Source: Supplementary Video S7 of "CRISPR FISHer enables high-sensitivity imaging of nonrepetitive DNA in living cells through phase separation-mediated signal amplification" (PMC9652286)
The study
The authors label nonrepetitive DNA in live human cells with nuclease-dead Cas9 (dCas9), a single guide RNA carrying two PP7 aptamers, and a fluorescent protein that binds those aptamers (foldon-GFP-PCP). They apply it to chromosomal genes, broken chromosome ends, viral DNA and small extrachromosomal circular DNAs (eccDNAs).

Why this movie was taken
It is one of a set following individual eccDNAs and chromosomal loci over time. The target is eccGABRR1, a native circular DNA identified in HepG2 cells (the cell line here is inferred from the text). The guide RNA targets the junction sequence formed where the circle closes, which is absent from the human genome. Green is foldon-GFP-PCP, meant to mark the targeted DNA. Left: GFP signal in a 3D box. Right: a 3D plot of tracks, with X, Y and Z positions in µm, coloured by time; scale bar 5 µm. The tracks are already drawn in the first frame. The recording period is given as 5 min; the frame interval is not stated and no clock is printed.

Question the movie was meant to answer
How do labelled eccGABRR1 spots behave in space over a few minutes in a living cell?

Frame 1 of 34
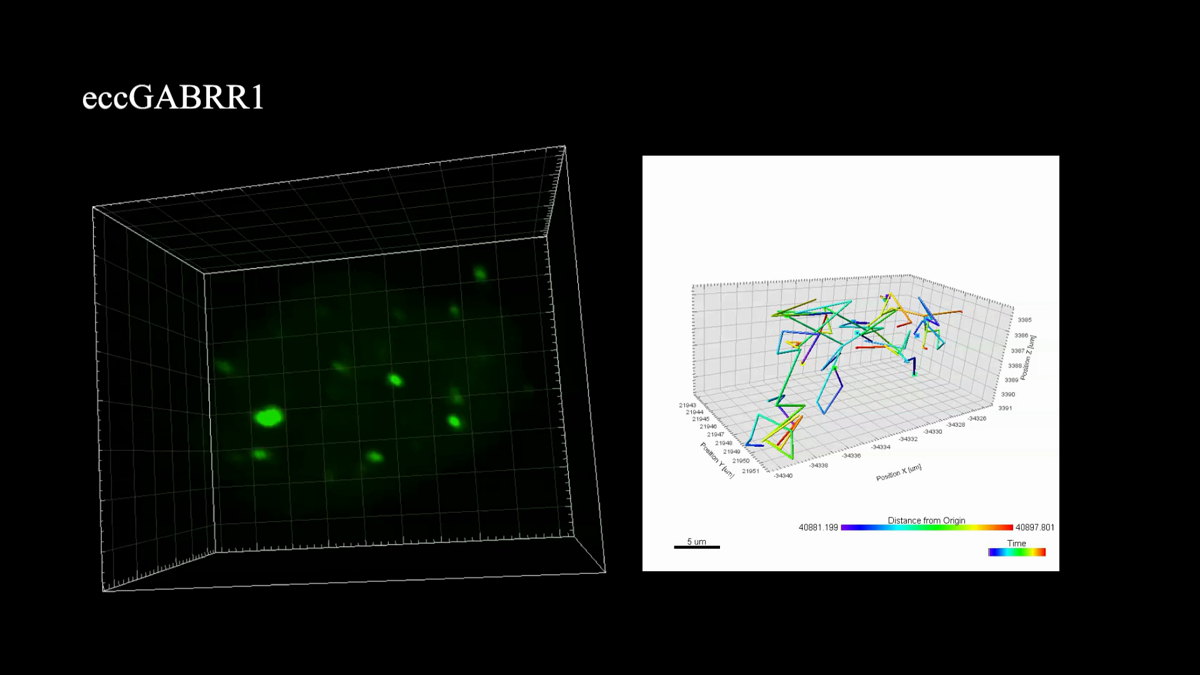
In this living human cell, probably HepG2, the guide RNA directs dCas9 to the junction where eccGABRR1 closed into a circle, a sequence absent from the genome, so the linear GABRR1 gene should not be marked. The guide's two PP7 aptamers recruit foldon-GFP-PCP. Foldon forms trimers, so each reporter unit can bridge several aptamers and probably builds a large local assembly, which would explain how one nonrepetitive site can outshine free reporter.

The reporter is now concentrated in roughly ten discrete foci over a faint, rounded haze, most likely unbound reporter filling the nucleus, although no nuclear marker confirms that boundary. Foci differ in brightness, partly perhaps through depth. One is much larger and brighter than the rest; it could be several clustered circles, an unusually large assembly on one circle, or a reporter aggregate without DNA.

The experiment probes mobility. A chromosomal locus is held by the chromatin fibre on either side, whereas a small circle has no such linkage and could roam farther unless it binds chromatin or is caged by it. The tracks, already drawn for the whole recording, include jagged paths spanning micrometres, which hints at roaming, but this single frame shows no motion yet.

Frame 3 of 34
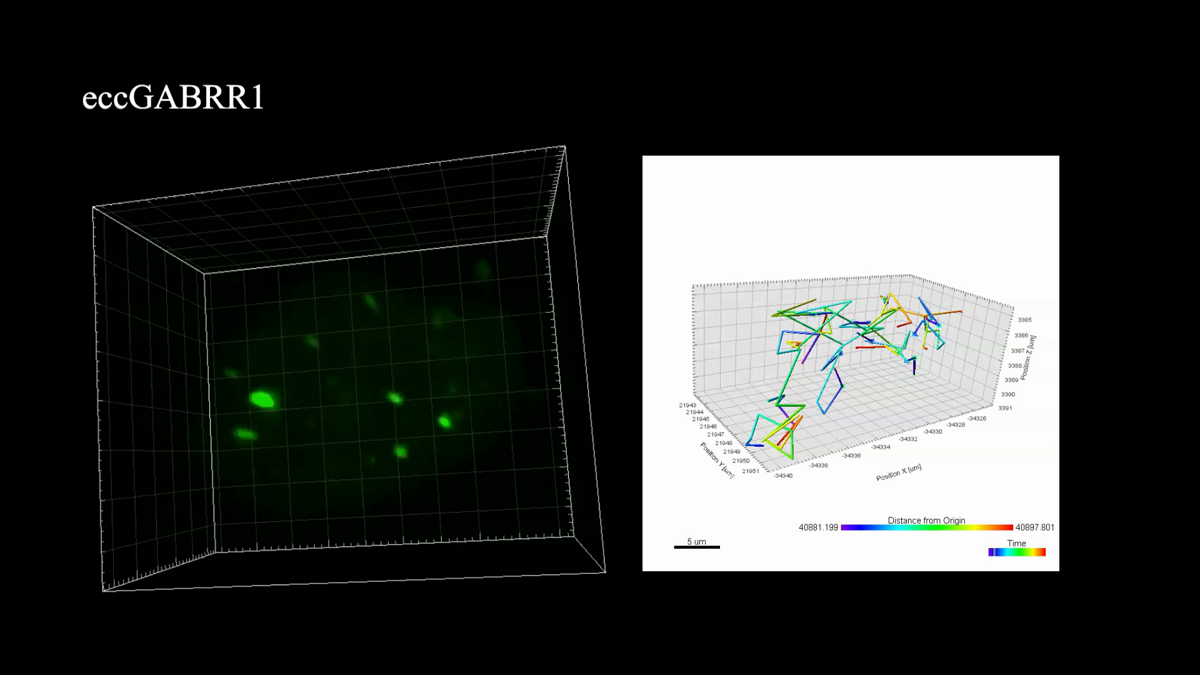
The labelled foci are changing position relative to one another, the first direct sign that these assemblies move within the cell. The largest focus and its small neighbour have shifted roughly the same way, while a central focus has moved the opposite way and one near the lower edge has moved sideways, assuming each is matched correctly. One bright focus has barely moved. Drift or rotation of the whole nucleus would not produce this mixture.

Thermal motion through gaps in the chromatin, with temporary binding or caging, could explain it, as expected for circles free of a chromosomal tether. The shared shift of the two neighbours might reflect local chromatin flow or chance. The largest focus travels about as far as some smaller ones, so size alone is not holding it in place, although its motion does not show whether it contains DNA.

Some faint foci appear or dim, probably as they change depth; reporter loss or gain remains possible.

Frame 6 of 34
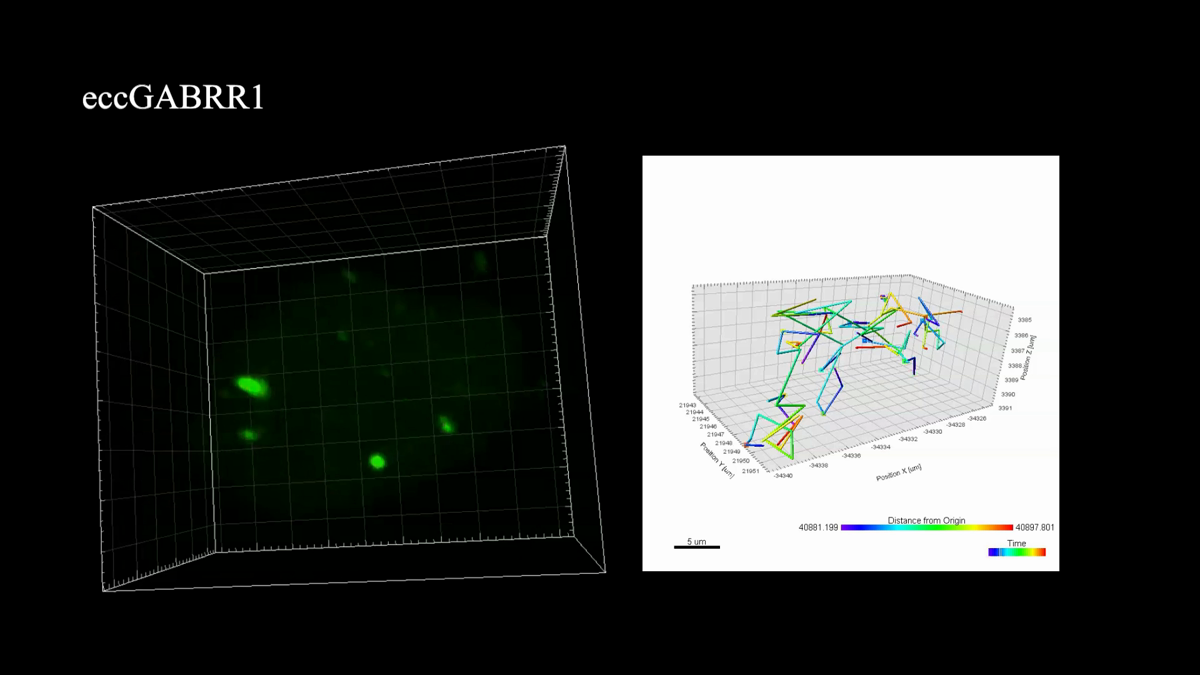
The labelled assemblies keep moving independently. The largest focus has shifted outward while its small neighbour has barely moved, so the gap between them has widened; this weakens my earlier suggestion of local chromatin flow carrying both and favours a chance shared step.

The central focus is no longer visible, while the lower one, if matched correctly, has moved sideways and become rounder and roughly twice as bright. Two explanations fit: the central assembly left the well-detected depth as the lower one entered it, or the two met and now overlap or cluster. The two had drawn closer over the previous interval, and the lower focus now holds about as much signal as both did together, which favours overlap. The meeting itself was not caught, so fusion is only a guess. The focus that hardly moved earlier remains nearly in place but is dimmer and uneven, perhaps from a depth change or movement during acquisition.

Such a mix of mobile and lingering foci would suit untethered circles diffusing between chromatin obstacles, some briefly caged or bound. Reporter aggregates without DNA could behave similarly, so motion alone does not identify eccDNA.

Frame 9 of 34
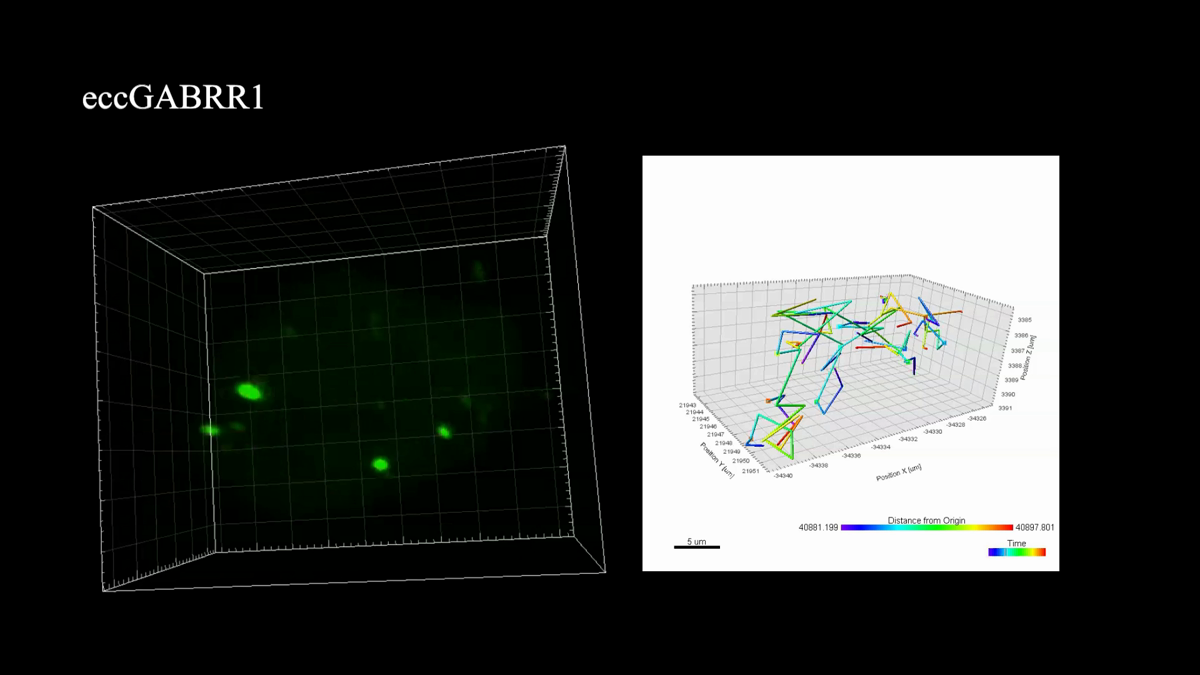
The three strongest assemblies have become locally confined over this interval: the largest focus, the round lower one and the one opposite have each shifted by no more than about their own width. The largest and lower foci moved more freely earlier, so the same assembly seems to alternate between travelling and lingering, as expected if a circle is briefly caged by chromatin or binds it. With so few sampled positions, a path that left and returned would look the same.

The small neighbour is the exception. A brighter focus now lies farther out toward the nuclear edge, with a faint one just inside it. Either the neighbour jumped outward and another entered view, or the neighbour dimmed in place and the outer focus arrived from another depth.

The focus that looked uneven is compact again, which argues against lasting reporter loss. The lower focus remains single, so the question of whether it merged with the central one stays open.

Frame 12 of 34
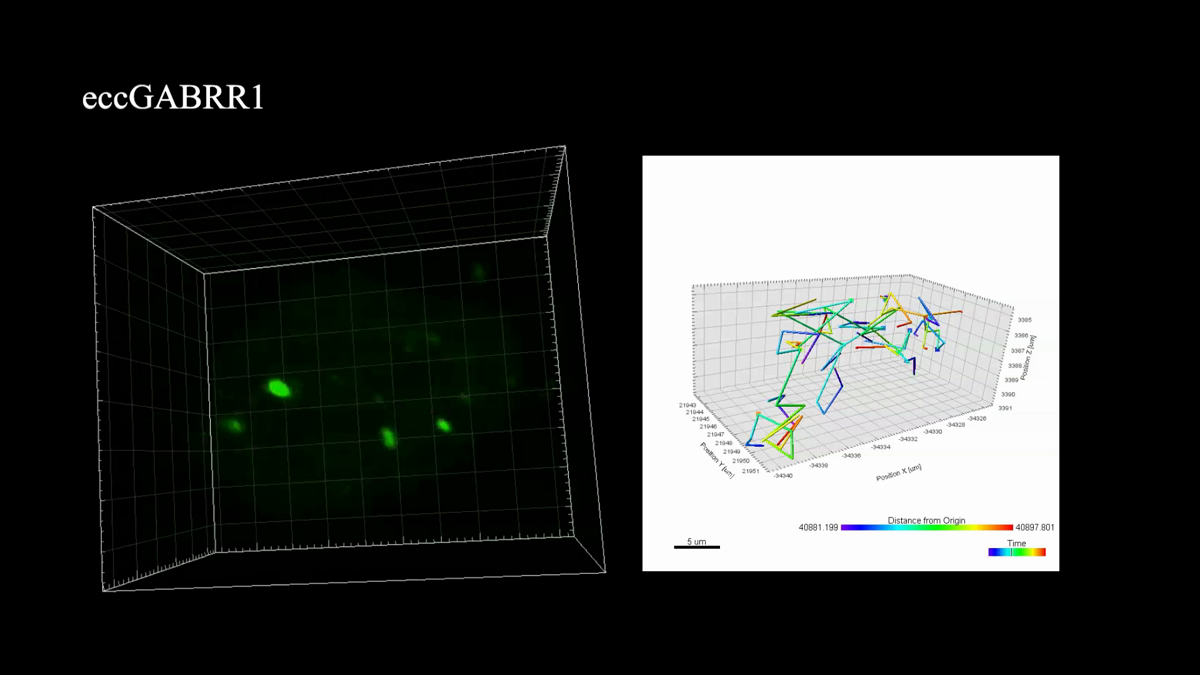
The labelled assemblies have left their brief confinement, and they do so unevenly. The largest focus has moved inward by slightly more than its own length, and the lower one has moved toward the middle of the haze by more than its width. This supports alternation between lingering and travelling, as expected if a circle escapes a chromatin cage or a transient binding partner.

The focus opposite barely moves, and its small step matches those of two faint foci nearby in size and direction. That shared step suggests they were carried together, probably by slight nuclear or chromatin movement, so this focus could be chromatin-bound.

The lower assembly is now elongated and dimmer, stretched roughly along its path. Movement during acquisition would explain this, as would two overlapping assemblies beginning to part, but no separation is visible.

Near the nuclear edge, one dim, diffuse focus replaces the previous pair, sitting almost where the inner, fainter one was. Either the outer assembly moved inward or it left view as the inner one brightened.

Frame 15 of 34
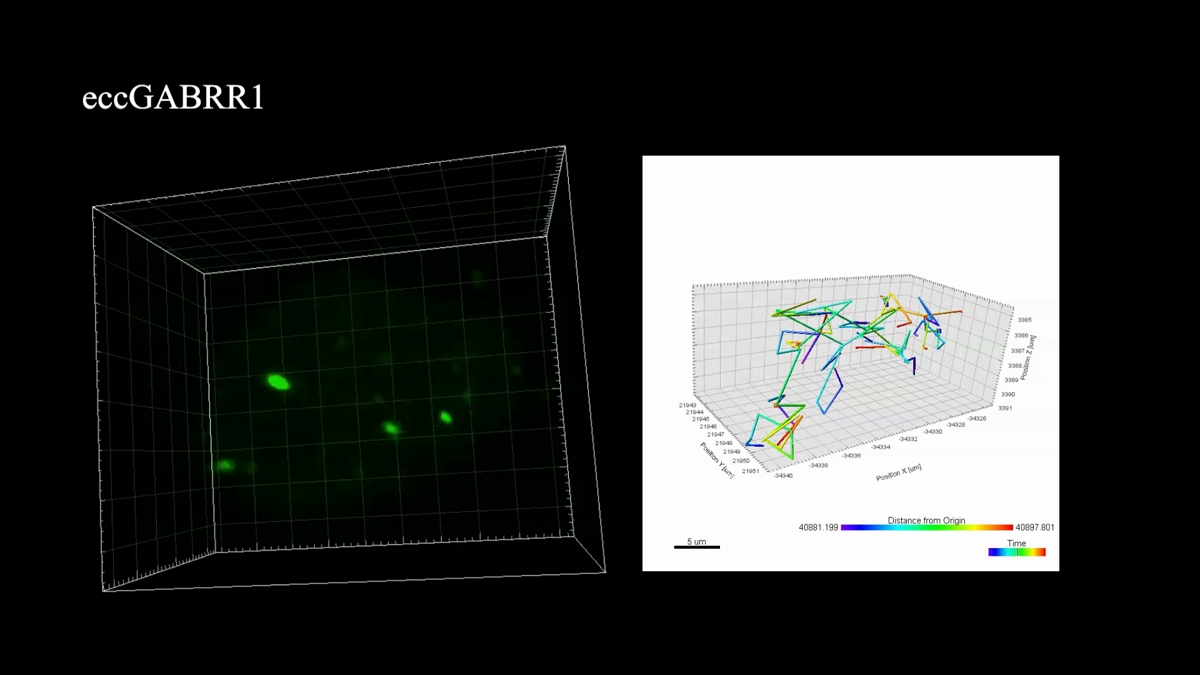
Mobility now differs sharply between assemblies. The dim focus near the nuclear edge appears to have travelled nearly twice the length of the largest focus, along the periphery, while the three strongest foci each moved by less than their own length. If it is the same assembly, such a long displacement suits a circle with no chromosomal tether moving through relatively open space. It could instead have left view while another rose into it, and a faint companion now lies just inside the new position.

The three strong foci took small steps in a similar direction, but two faint foci between and beside them stayed put and another near the far edge moved the opposite way, so simple drift of the whole nucleus does not explain it. One of those stationary foci lies near the focus I called possibly chromatin-bound, which weakens that inference from shared motion.

The lower assembly is more compact, with only a faint tail. No second focus has separated, favouring movement during acquisition over two assemblies parting.

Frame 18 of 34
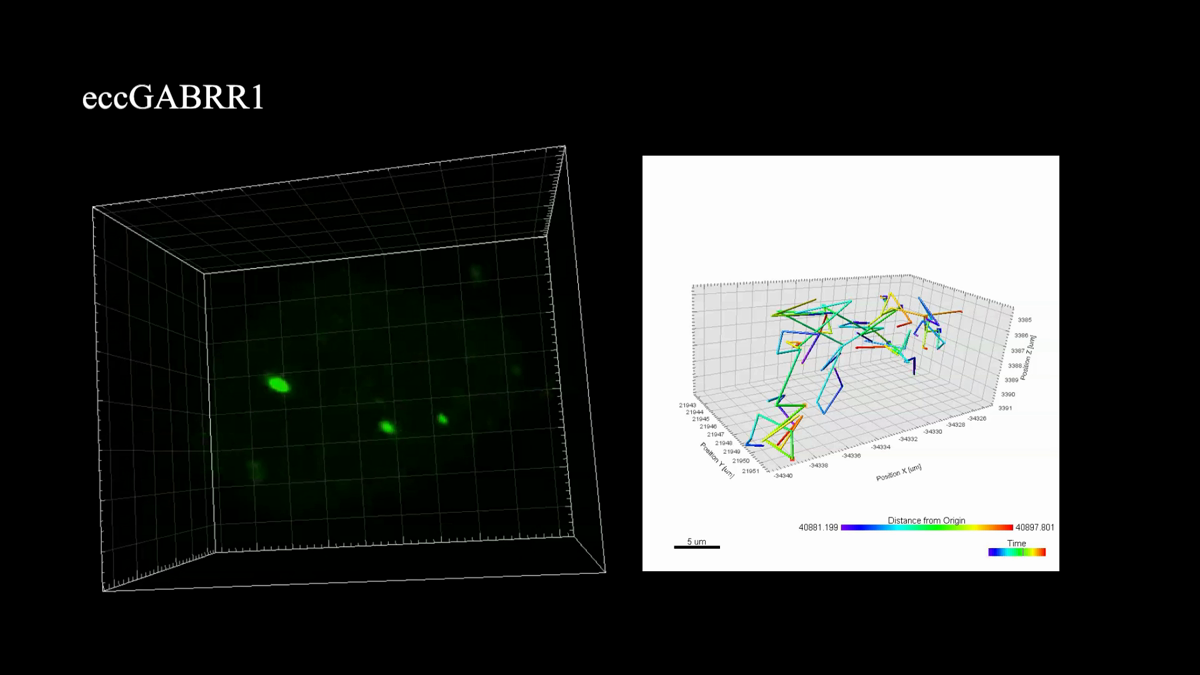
The three strongest assemblies are lingering again. Each moves by well under its own length, and the lower one, now compact without its tail, is single and as bright as before or brighter. The steps are too small for their directions to show whether any foci were carried together, although a faint focus close to the lower one again stays put. Local caging or brief chromatin binding would fit, as would paths that return between sampled positions.

The assembly near the nuclear edge behaves differently: the bright outer focus is gone, leaving a dim, diffuse one close to where its faint companion was. The simplest reading is that the companion stayed while the outer assembly left the well-detected depth; an inward move with dimming is also possible. Bleaching is under way, since the reporter haze has lost about a third of its signal since the start, but it fell by less than a tenth in this interval, too little to remove a bright focus at once. The opposite focus also lost about a third of its signal, probably partly through depth. With two assemblies probably sharing the edge region, the long peripheral displacement I described earlier is less certain, since one may have been mistaken for the other.

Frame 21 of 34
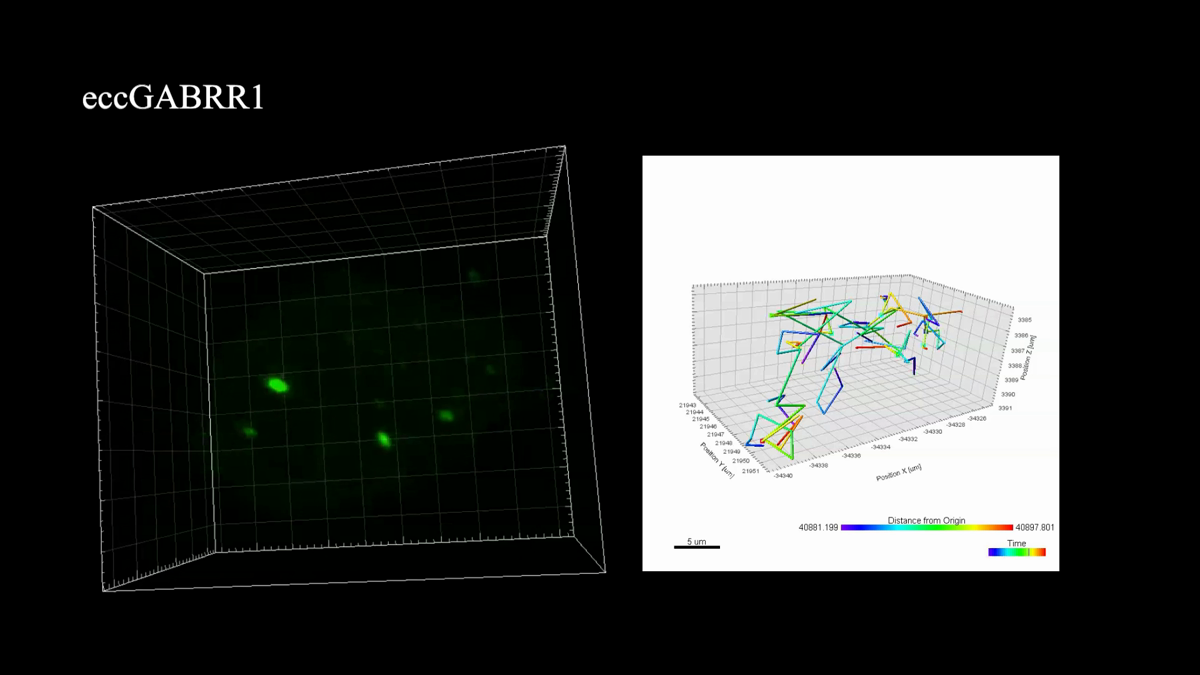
The labelled assemblies again split into lingering and travelling ones. The largest focus has hardly moved, extending its confinement, probably by caging or binding, although excursions between these frames could be missed. The lower focus has moved outward by roughly its own length, while the opposite one took a smaller step in a different direction. Their similar steps earlier therefore need not mean they were carried together. The faint focus between them stays nearly still, so whole-nucleus drift cannot explain this.

The opposite focus is dimmer at its core and broader, but its total signal is nearly unchanged, which fits a change of depth or movement during acquisition and argues against reporter loss.

Near the nuclear edge, a compact, brighter focus now lies closer to the largest one, and the diffuse focus is gone from its earlier place. If they are the same assembly, it travelled about one and a half times the largest focus's length, back along the periphery, as an untethered circle could do within an open pocket. Replacement by another assembly remains possible, as does a swap among the faint foci on the far side, where one now appears farther inward.

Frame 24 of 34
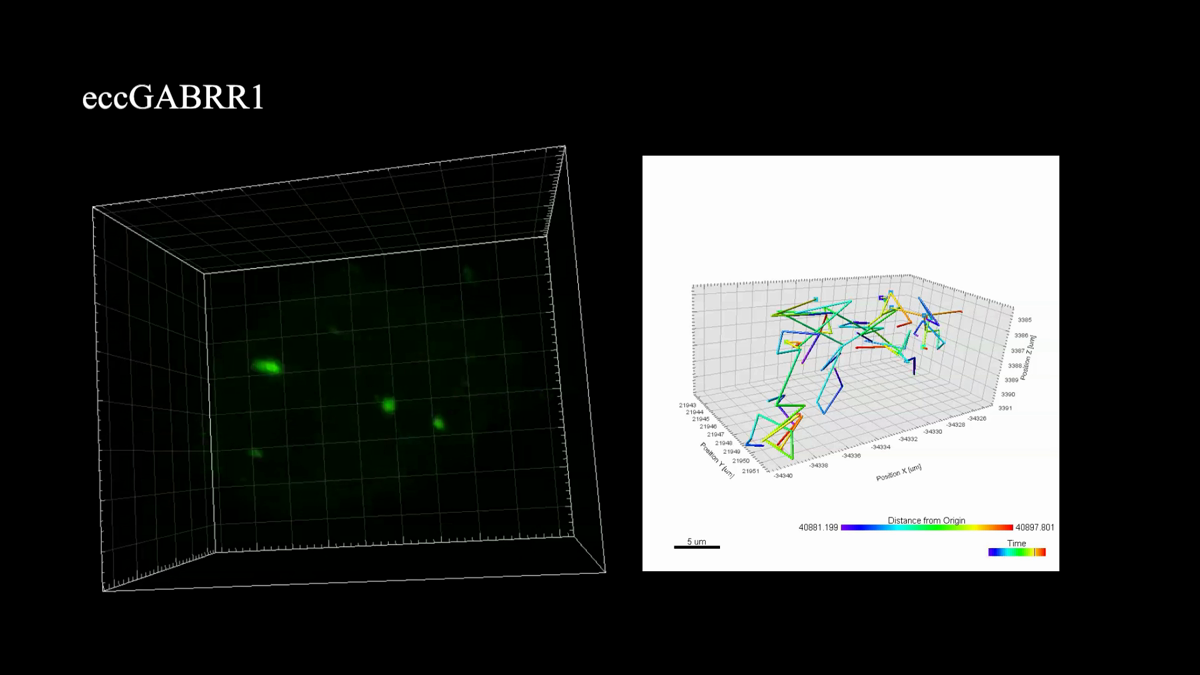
The largest assembly has left its confinement, shifting by a little less than its own length. The focus near the nuclear edge has moved a similar distance the opposite way, widening the gap between them, so whole-nucleus drift is not responsible. Escape from a chromatin cage or a transient binding partner would explain the largest one's release.

Its core is dimmer and it is drawn out, with a weaker side extending outward. Its total signal falls only about as much as the haze does, so the reporter is spread rather than lost. Movement during acquisition could cause this, as could a cluster of circles loosening, but no separate focus has emerged.

The lower assembly appears to have jumped inward by more than twice its length, landing beside the faint stationary focus. A weak spot persists at its inner flank, close to where the faint one was, and the bright focus has gained no signal. That favours two neighbouring assemblies over a merger, although replacement from another depth cannot be excluded. The opposite focus has moved by about its own length, its largest clear step so far, and is compact and brighter at its core again, supporting a depth change over lasting reporter loss.

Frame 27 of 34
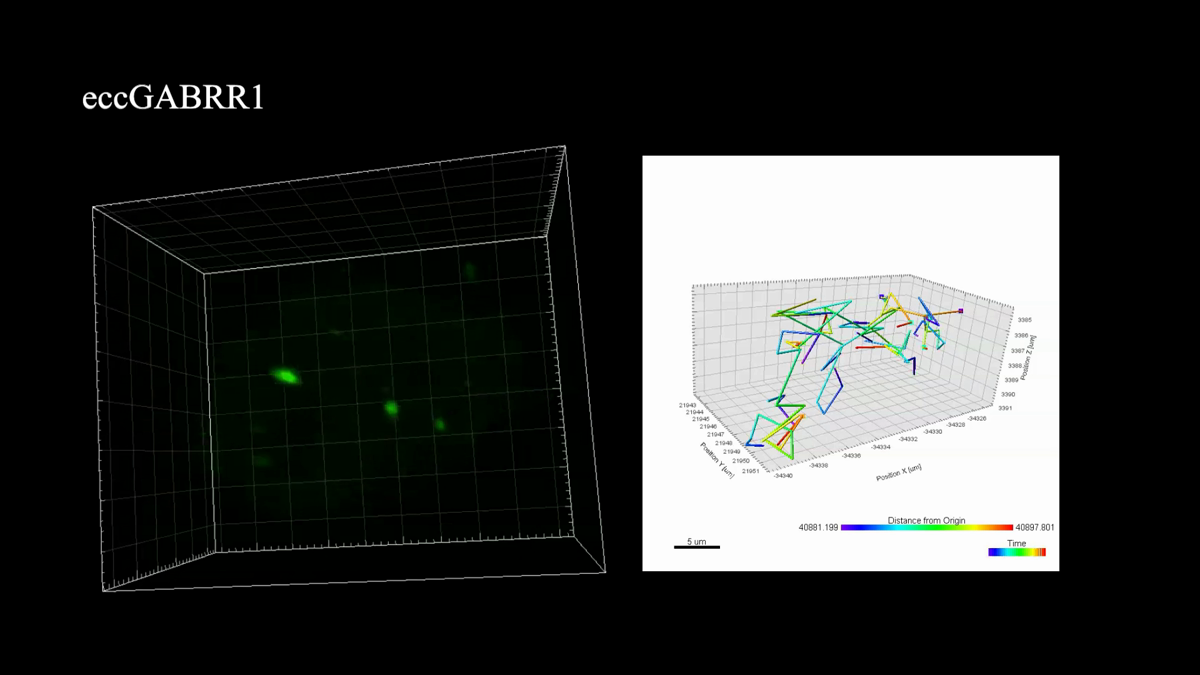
The largest assembly keeps moving after its escape but has largely turned back, stepping inward by nearly its own length, about as far as it went before. The lower and opposite foci barely move, which rules out whole-nucleus drift as the main cause. A reversal so soon after release suits random motion within a more open chromatin pocket better than directed travel, while the others are probably caged or bound. Its weaker outward side has mostly gone without shedding a separate focus, and its core is brighter, which favours movement during acquisition over a loosening cluster.

The lower focus remains single and bright near the former stationary site, and a faint spot lies separately just inward of it. If this is the earlier faint focus, the two assemblies have not merged. Lingering there suits a local binding site or cage.

Near the nuclear edge, the compact focus has become dim and diffuse after a small inward step, and a fainter patch lies closer to the largest focus. The assembly probably changed depth while another came partly into view. The opposite focus has lost more than a third of its signal in place while the haze barely fell, so a depth change or reporter loss is likelier than bleaching alone.

